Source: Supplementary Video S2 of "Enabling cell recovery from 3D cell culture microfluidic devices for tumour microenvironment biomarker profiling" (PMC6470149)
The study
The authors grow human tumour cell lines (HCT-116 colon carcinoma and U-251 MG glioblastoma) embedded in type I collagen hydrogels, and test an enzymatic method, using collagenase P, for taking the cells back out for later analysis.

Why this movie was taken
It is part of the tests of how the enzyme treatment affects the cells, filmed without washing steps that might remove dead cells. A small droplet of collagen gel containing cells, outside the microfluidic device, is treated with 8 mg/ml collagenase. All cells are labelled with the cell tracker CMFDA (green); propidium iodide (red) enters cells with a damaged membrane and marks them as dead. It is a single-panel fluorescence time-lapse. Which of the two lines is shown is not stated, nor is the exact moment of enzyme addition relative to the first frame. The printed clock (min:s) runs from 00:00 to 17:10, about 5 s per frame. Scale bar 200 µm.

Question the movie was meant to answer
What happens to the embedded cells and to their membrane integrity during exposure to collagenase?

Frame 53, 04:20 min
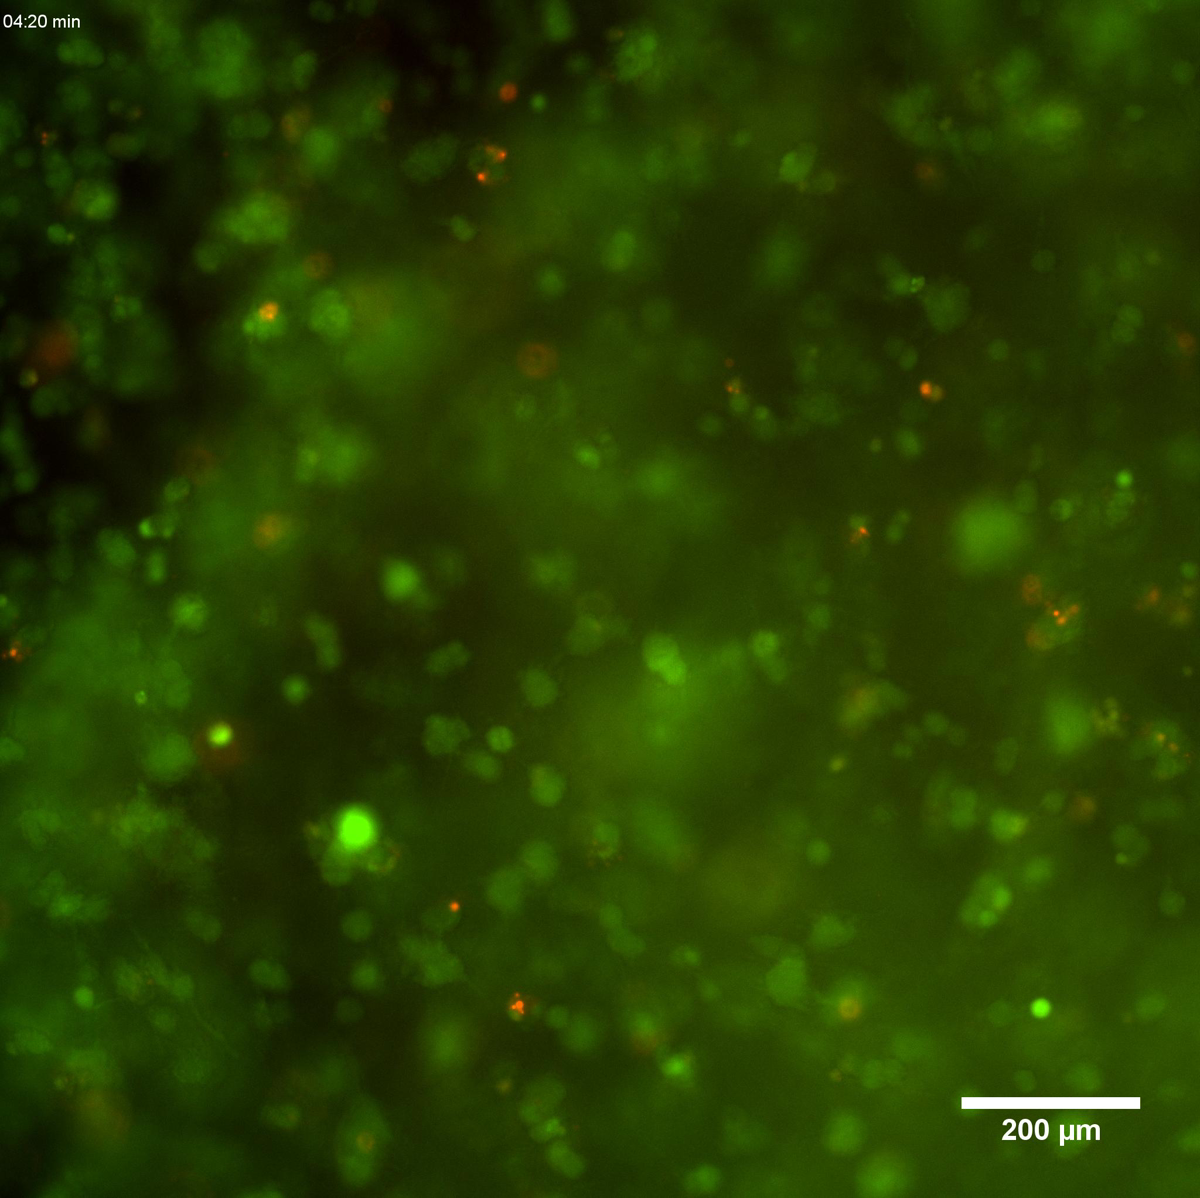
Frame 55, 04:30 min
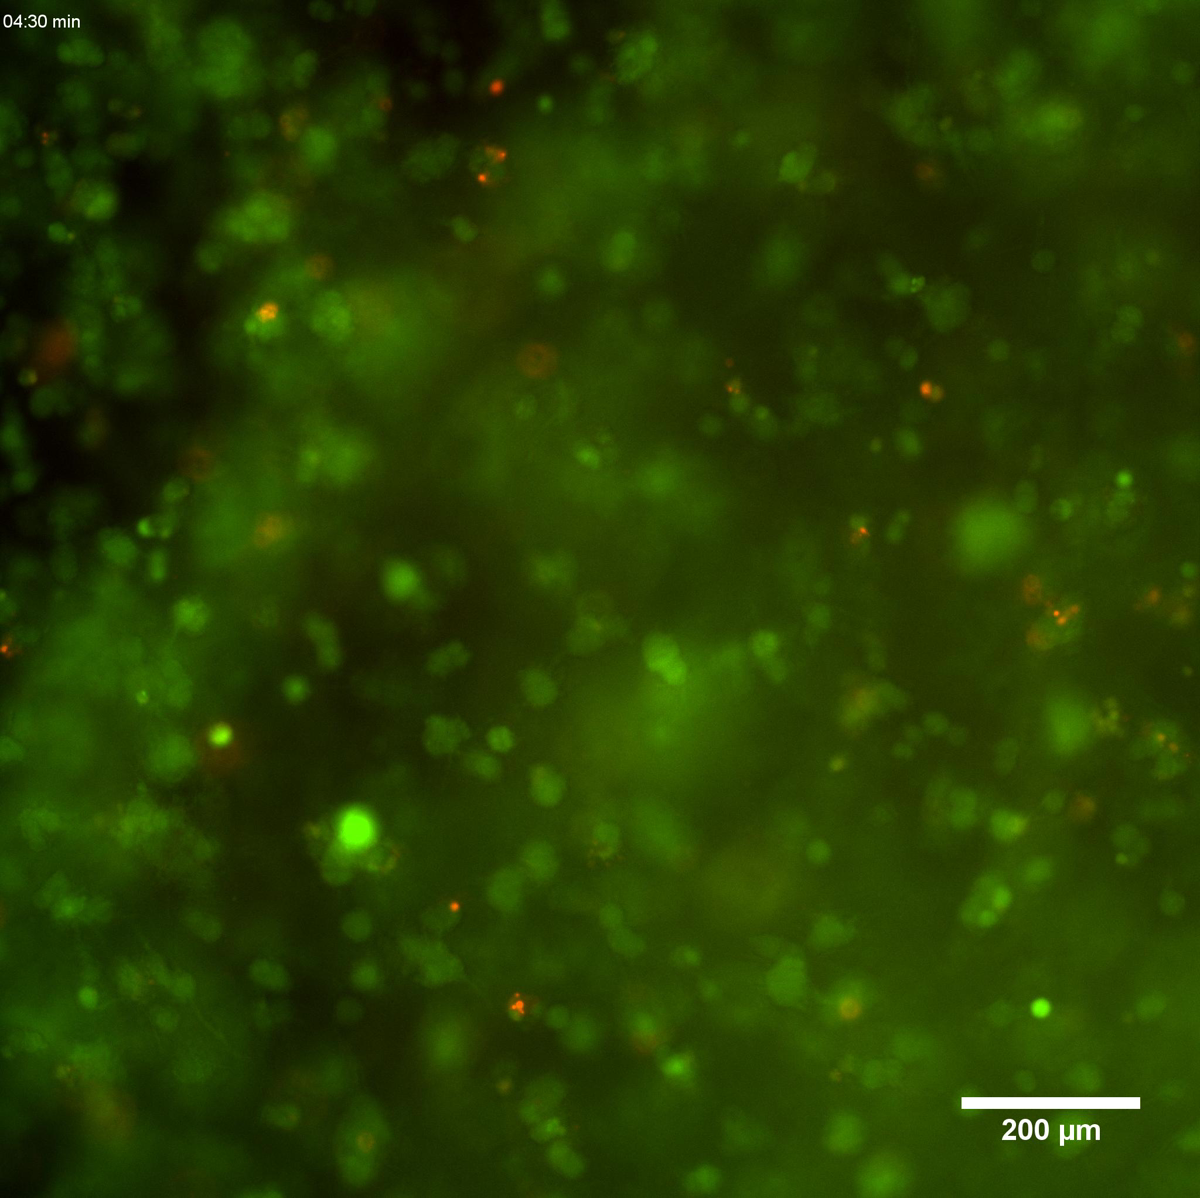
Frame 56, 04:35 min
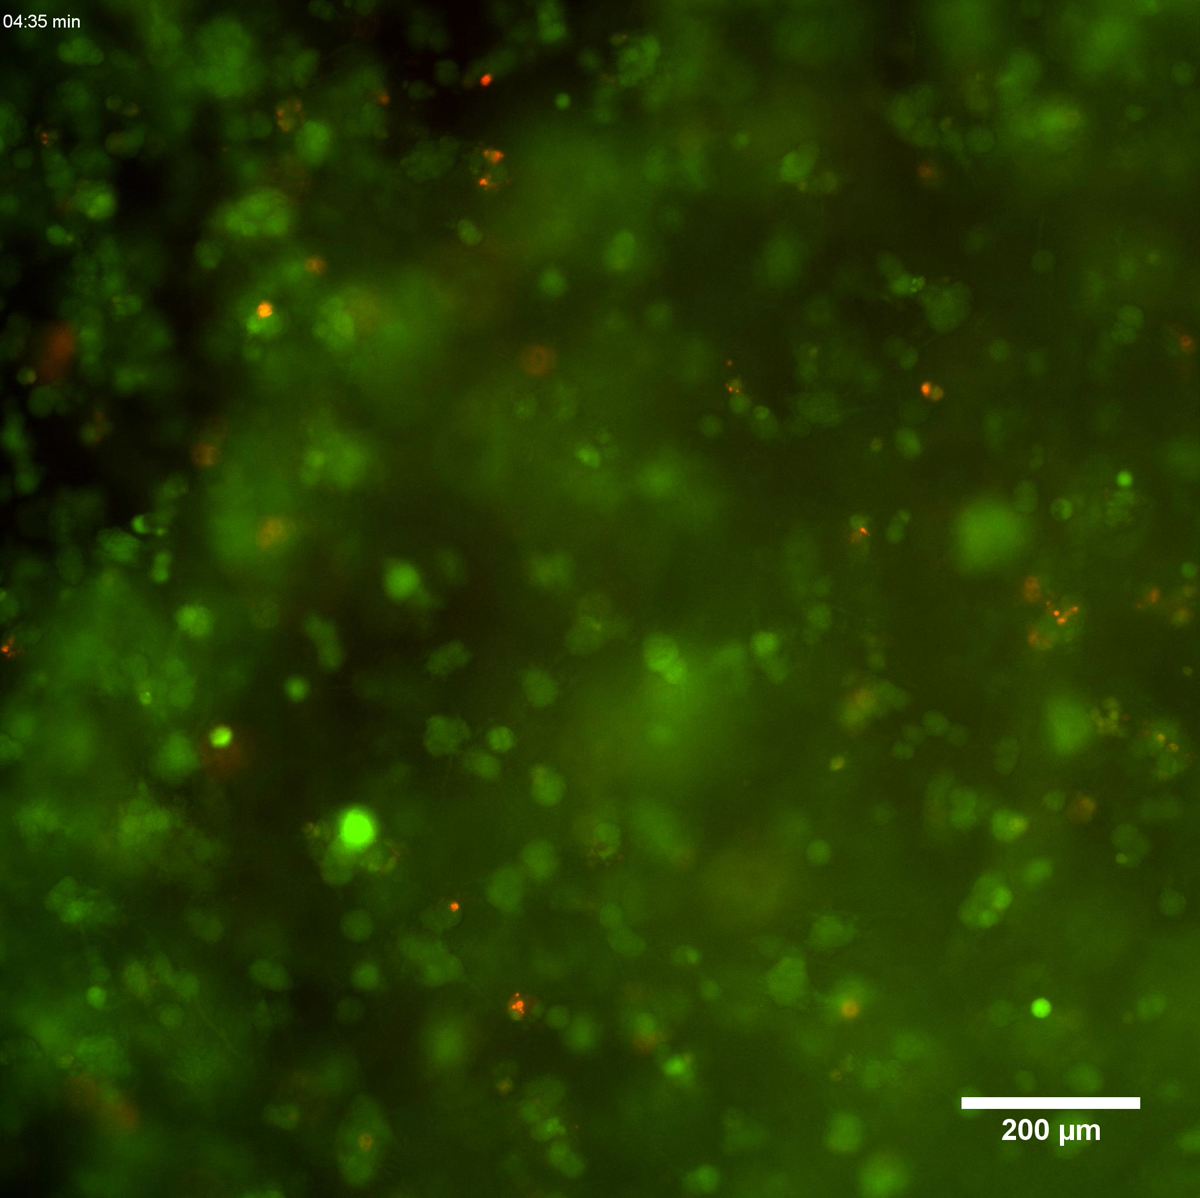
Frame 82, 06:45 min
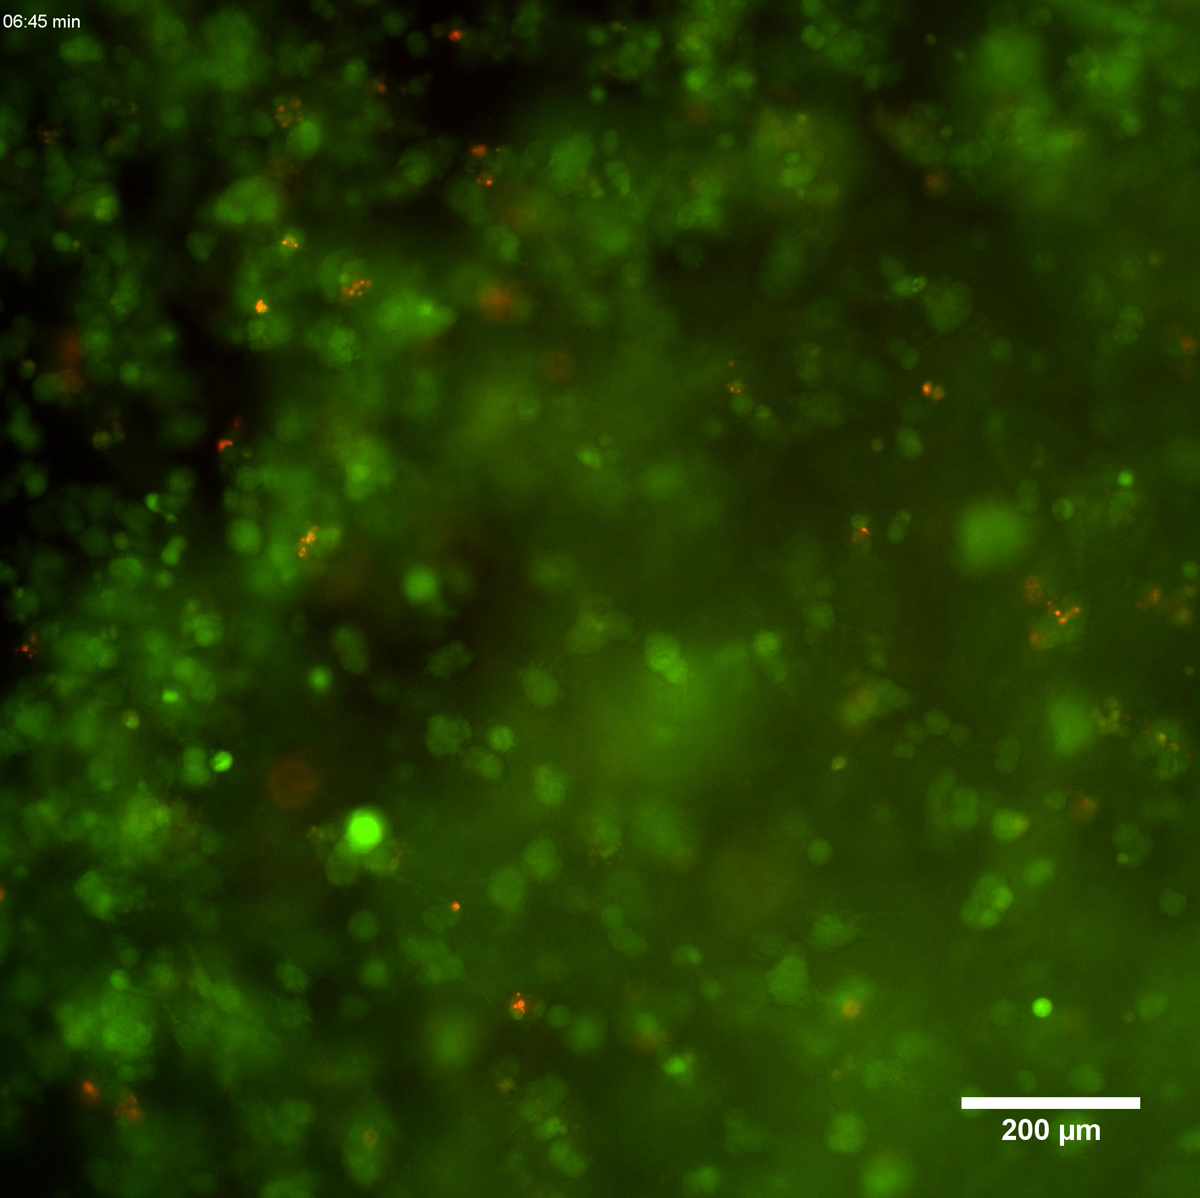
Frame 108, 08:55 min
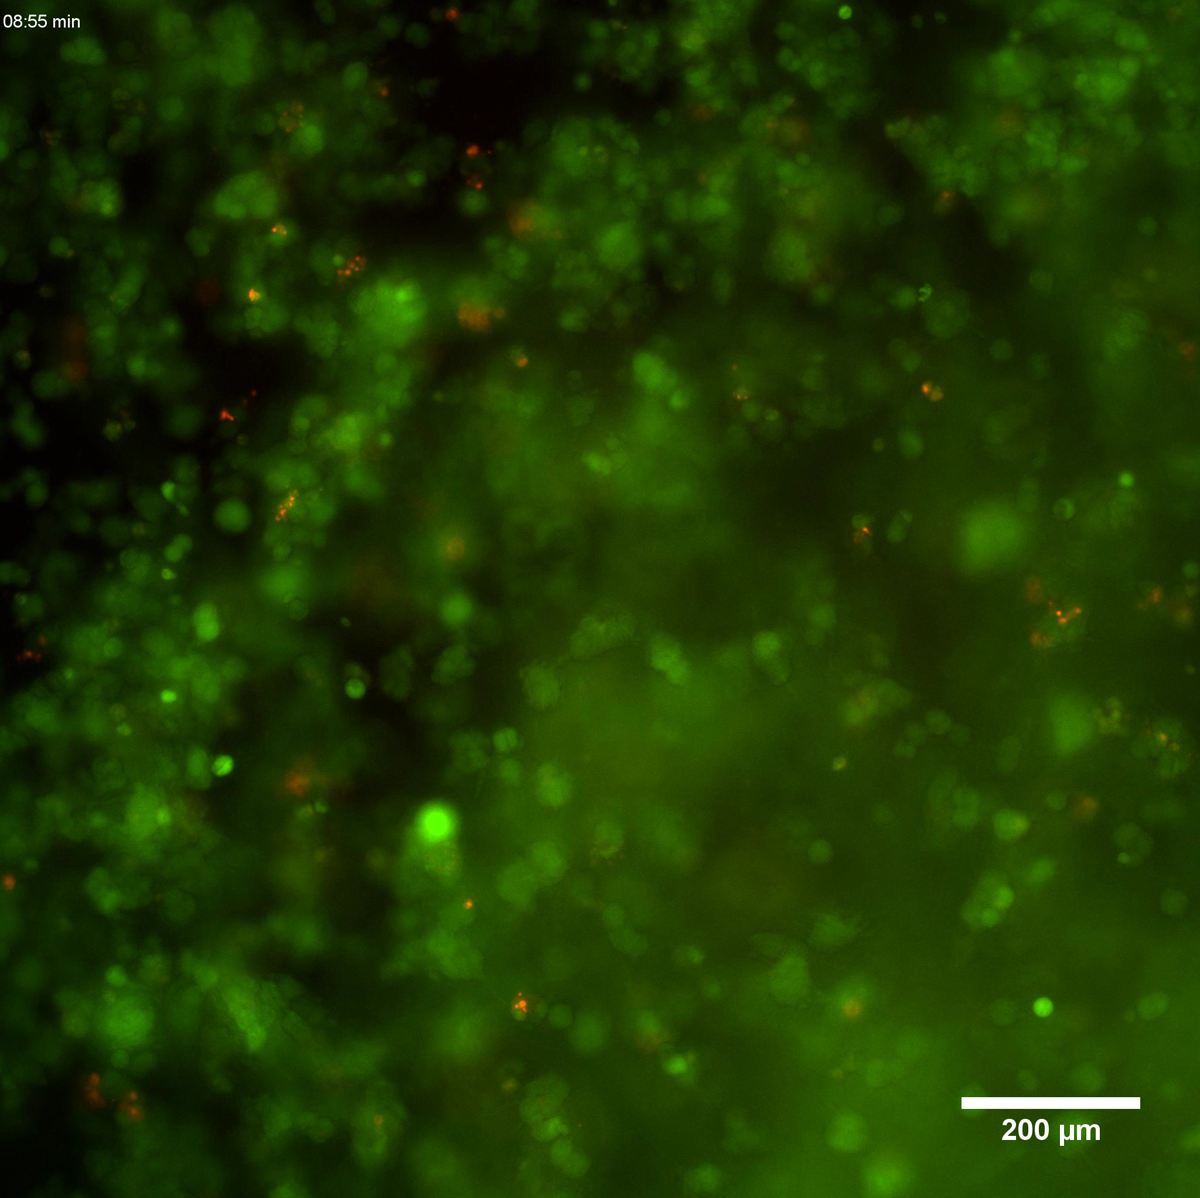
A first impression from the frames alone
An apparently double-positive cell separates into a CMFDA-only cell and a different, dead cell at another depth. Seen: at 00:00 a small bright CMFDA cell sits inside a diffuse propidium halo and looks like one dying cell. From about 03:55 the halo slides out from beneath or above it. By 08:45 the two are roughly 85 µm apart: the CMFDA cell shows no evident propidium, and the halo has become a cluster of propidium-positive specks. The notes followed the dead cell but not this split. Inference: the two lay at different depths on the same line of sight, so gel at one depth moved tens of micrometres while gel at another barely moved. Release is therefore sheared in depth, not only a front across the field. It also means that projected CMFDA/propidium overlap in a thick gel can wrongly suggest a dying cell, which bears on the viability question. A less likely alternative is that one dying cell shed its nuclear remains.

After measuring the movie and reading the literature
Apparent dying cell is two objects overlapping in depth
In a dissolving collagen gel, one apparent dying cell proved to be a bright cell without detectable death stain and a blurred dead object at another depth, which drifted about 100 µm apart.

The decisive tests, a z-stack or the original separate channels, are not available, and the only other movie shows no cells. What follows concerns one pair.

At the start a small bright CMFDA cell at left sits inside a red propidium halo and looks like one dying cell. The first reader said these are two objects that drift apart, and the pixels agree.

Green leaks into red at about 0.35 of its strength, so I subtracted that. The two signals are 3.5 µm apart at frame 1, begin to separate around frames 41-46, are 11 µm apart at frame 55, peak near 100 µm around frame 93, then approach again to about 60 µm at 146. The green cell moves about 31 µm, the dead object about 118 µm.

Refocusing steps occur at 55-56 and 127-128. The split begins before the first. In the second, the propidium specks sharpen while the green cell blurs, so they lie at different depths then. At the start the propidium is already a defocused disc over 40 µm wide around a 20 µm cell.

After separation the green cell's red is what leakage gives: slope 0.32-0.35, against 0.33-0.35 in a green-only cell. Two measurements go against a simple account. The core had a small extra red before frame 60, most of which vanished around the first refocus. The halo's total propidium fell 34% before frame 55, more than most other spots, and then varied between 44k and 53k. I still prefer two objects, at about 90%.

How common is this? Of 70 compact green peaks, 17 looked double-positive at frame 1; 14 could be followed to frame 108, and 1 of 14 separated. Most others lie in still gel, so they are uninformative, and in the moving field it was 1 of 4. Neither is a rate.

The wider claim of gel sheared in depth is only partly supported: different movement at two depths is seen, the cause is untested. Dim green cells stay near the specks, which favours moving fragments.

The paper gives viability of 98.3-98.9% from this time-lapse by manual counting and does not discuss overlap in what I read; its Fig. S2 could not be opened. The dead object is real, so a count of dead cells need not change.

The nearest opened paper, PMC6114514, already shows that 2D projection risks false colocalisation; PMC13635604 notes overlap and blur in live/dead counting. What is left is one filmed example of an ordinary imaging pitfall.

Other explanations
1) One dying cell sheds its nuclear remains: about 4%. Predicts a focused PI nucleus inside the green outline, then a gap. The PI was a wide defocused disc from frame 1 and the green cell kept its width of about 19-20 µm. For it: the early core excess and the fall in PI total before frame 55.
2) The CMFDA cell was also weakly PI-positive, with a second dead cell behind it: about 4%. The early core excess fits; its abrupt fall at a refocus and the later control-like slope do not.
3) Focus jump or channel misregistration makes the split: below 1%. Separation grows before frame 55 and reaches about 100 µm, while 13 of 14 tracked apparent double-positives stay coincident.
4) Green bleed-through makes the cell look red: true for much of its yellow colour, but not for the halo.
5) Two touching neighbours at nearly one depth: about 1%; contradicted by the different focus.

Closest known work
PMC6114514 (opened), nearest: 2D maximum projections give higher colocalisation estimates and a risk of false positives compared with 3D analysis. Same principle; differs in being subcellular (Tau/microtubulin) and from z-stacks, with no viability dyes or gel breakdown.
PMC13635604 (opened): live/dead counting in 3D bioprinted constructs; overlapping cells and out-of-focus signals disturb segmentation and counts; no apparent double-positive separating over time in the passages read.
PMC9119453 (opened): widefield projection of 3D spheroids; no double-positive issue in the passages read.
PMC13206504 (opened): PI brightness in spheroids, optical sectioning listed as a limit.
PMC7709630 (search opening only): bulk collagen gel degradation.
Left as new: only the single filmed instance in which gel breakdown separates the overlapping pair.

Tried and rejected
- Core versus mirror-point test: equal at frame 1 (52 vs 53), but at 3.5 µm separation the two points overlap, so it has no power; replaced by the masked disc fit and core/surround slope.
- First control coordinates hit the scale bar and wrong objects; redone in checks.
- Patch flow grid: too noisy in the moving field for a depth-shear map.
- First tracking of nine PI spots: several left-hand trackers jumped (e.g. PI14); replaced by a census from green peaks. That tracker can also jump in the left field, so 1 of 4 there is not a rate.
- Green at PI spots is about 0.3 of PI in many cases, so it may be red-to-green crosstalk; the 13 that stay coincident are not proven true double-positive cells. The bright one at (237,309) kept both signals, though it moved.
- Earlier claims withdrawn: that total PI is conserved through the split (it varies 44-53k) and that other spots fade equally.
- Absolute depth gap: not given, because the objective's NA was not found in the passages read.

